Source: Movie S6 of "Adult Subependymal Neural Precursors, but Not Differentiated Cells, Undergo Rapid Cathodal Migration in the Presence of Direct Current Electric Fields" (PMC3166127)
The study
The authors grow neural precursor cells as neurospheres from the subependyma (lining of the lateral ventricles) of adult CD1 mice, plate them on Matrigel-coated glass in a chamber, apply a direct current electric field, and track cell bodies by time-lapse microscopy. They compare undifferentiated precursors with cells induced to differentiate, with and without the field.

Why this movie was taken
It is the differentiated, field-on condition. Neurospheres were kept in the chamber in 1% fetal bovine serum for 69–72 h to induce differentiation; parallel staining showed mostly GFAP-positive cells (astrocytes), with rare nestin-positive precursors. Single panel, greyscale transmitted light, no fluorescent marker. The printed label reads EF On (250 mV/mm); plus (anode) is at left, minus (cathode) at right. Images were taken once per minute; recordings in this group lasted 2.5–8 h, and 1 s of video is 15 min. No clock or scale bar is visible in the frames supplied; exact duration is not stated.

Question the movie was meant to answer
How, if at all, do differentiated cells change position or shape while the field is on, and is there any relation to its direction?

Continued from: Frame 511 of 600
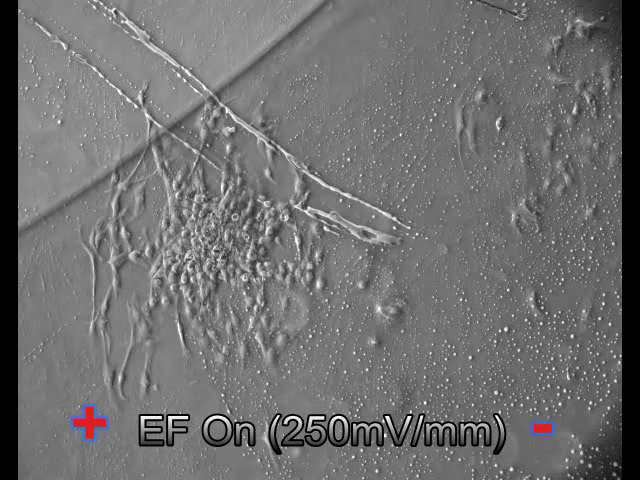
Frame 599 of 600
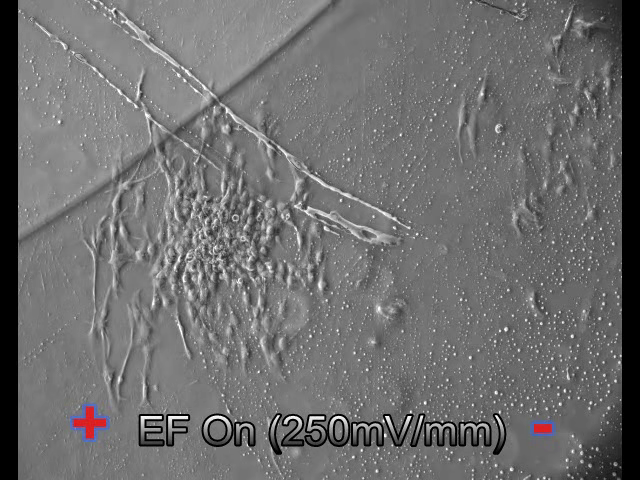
The colony ends as it has been throughout, remodelling its outline and anchors without travelling visibly toward either electrode. Over probably a little under an hour, the cell straddling the scratch has sent its process further beyond it, across the field axis. The cords still hold at the scratch, with one bent slightly toward its thicker neighbour, so that anchor is still being adjusted. The lower fringe keeps its radial cells but reaches little further.

Between the scratches, the poorly attached cell comes apart from its neighbour. About 20 minutes in, its bright body pulls free, crosses the scratch within a few minutes and later returns as a faint ring, leaving the flatter, smoother cell at the original site. Its sudden, back-and-forth course fits a detached cell or fragment rolling or drifting, not crawling.

Toward the cathode, a compact isolated cell has re-extended into a spindle largely across the field, beside others already lying that way. The motile cell moves slightly further back across the field, draws in its process and rounds up again, undivided. These cells thus remain mechanically active but show no visible galvanotaxis; without a field-off comparison, a subtle influence on shape cannot be excluded.

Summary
A neurosphere differentiated in serum, presumably mostly astrocytes, spreads on Matrigel and reshapes itself without travelling far. Matrix adhesions, cell-cell contacts and actomyosin tension probably set its form. Times assume that five video frames carry three one-minute images, a repeat seen throughout, making the movie about 6 h.

At the start, a crowded core sits within a ring of branched, stellate cells. By about 1.2 h (frame 117), the colony has loosened and some marginal cells have narrowed. By 2.1–2.7 h (frames 213–269), the core has drawn back from anchored anode-side cells, leaving a gap crossed by bridges. By 4.2–4.9 h (frames 419–485), cells have formed straight cords to a scratch and the lower fringe has extended. At about 5.5 h a poorly attached bright body breaks free between the scratches.

Many cells end as slender spindles lying across the field axis. I earlier favoured radial tension, but that does not easily explain the anode-side cords, which run alongside the core, or the similarly oriented isolated cells far from it.

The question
The cells change shape markedly but do not migrate toward either electrode to any visible extent. Tracked texture in the core shifts toward the cathode by just over half a cell width in 6 h, while the anode-side margin moves slightly outward early and then holds. The same measurement in the paper's movie of undifferentiated precursors (Movie S1) gives about five cell widths in 3.5 h. The small shift could be a weak bias or the core pulling free of its anode-side anchors.

Shape does relate to the field axis: stellate and irregular cells become spindles and cords largely perpendicular to it, most clearly in frames 485 and 599. In the paper's no-field movie of differentiated cells (Movie S7), colonies stay compact and show neither cords nor a consistent rise in alignment.

The answer is clear for large directed movement, but only partial for shape and slow drift, since each condition is one field of cells. The kymograph samples a line across the field, so it cannot test movement along it.

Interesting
1. Cells align across the field, both beside the colony and far from it. Many cell types do this while migrating in a field [PMC12193095], so differentiated cells may sense the field yet orient rather than migrate. The change in shape is visible, but its cause is only moderately likely to be the field; medium flow or local tension could contribute. Measure angles with the field off, rotated and reversed, and with flow alone; outline cells, because the shadowed contrast itself favours one direction.

2. The core separates from anchored marginal cells, and a concave bridge later thins. This probably reflects contractile tension and perhaps sorting of cells with different adhesion. I am moderately sure of tension, less of sorting. Cut bridges by laser to measure recoil, inhibit myosin II, and stain for cadherins, nestin and GFAP.

3. One isolated cell toward the cathode is motile. It rounds up, respreads, travels about three of its widths across the field by 2.7 h, then turns back and finally rounds again, undivided. Death or ordinary mitosis is unlikely during this; it may be a less differentiated or weakly attached cell. It ends less than one cell width nearer the cathode, so it moves without being steered strongly. Track many such cells with nestin and GFAP staining afterwards.

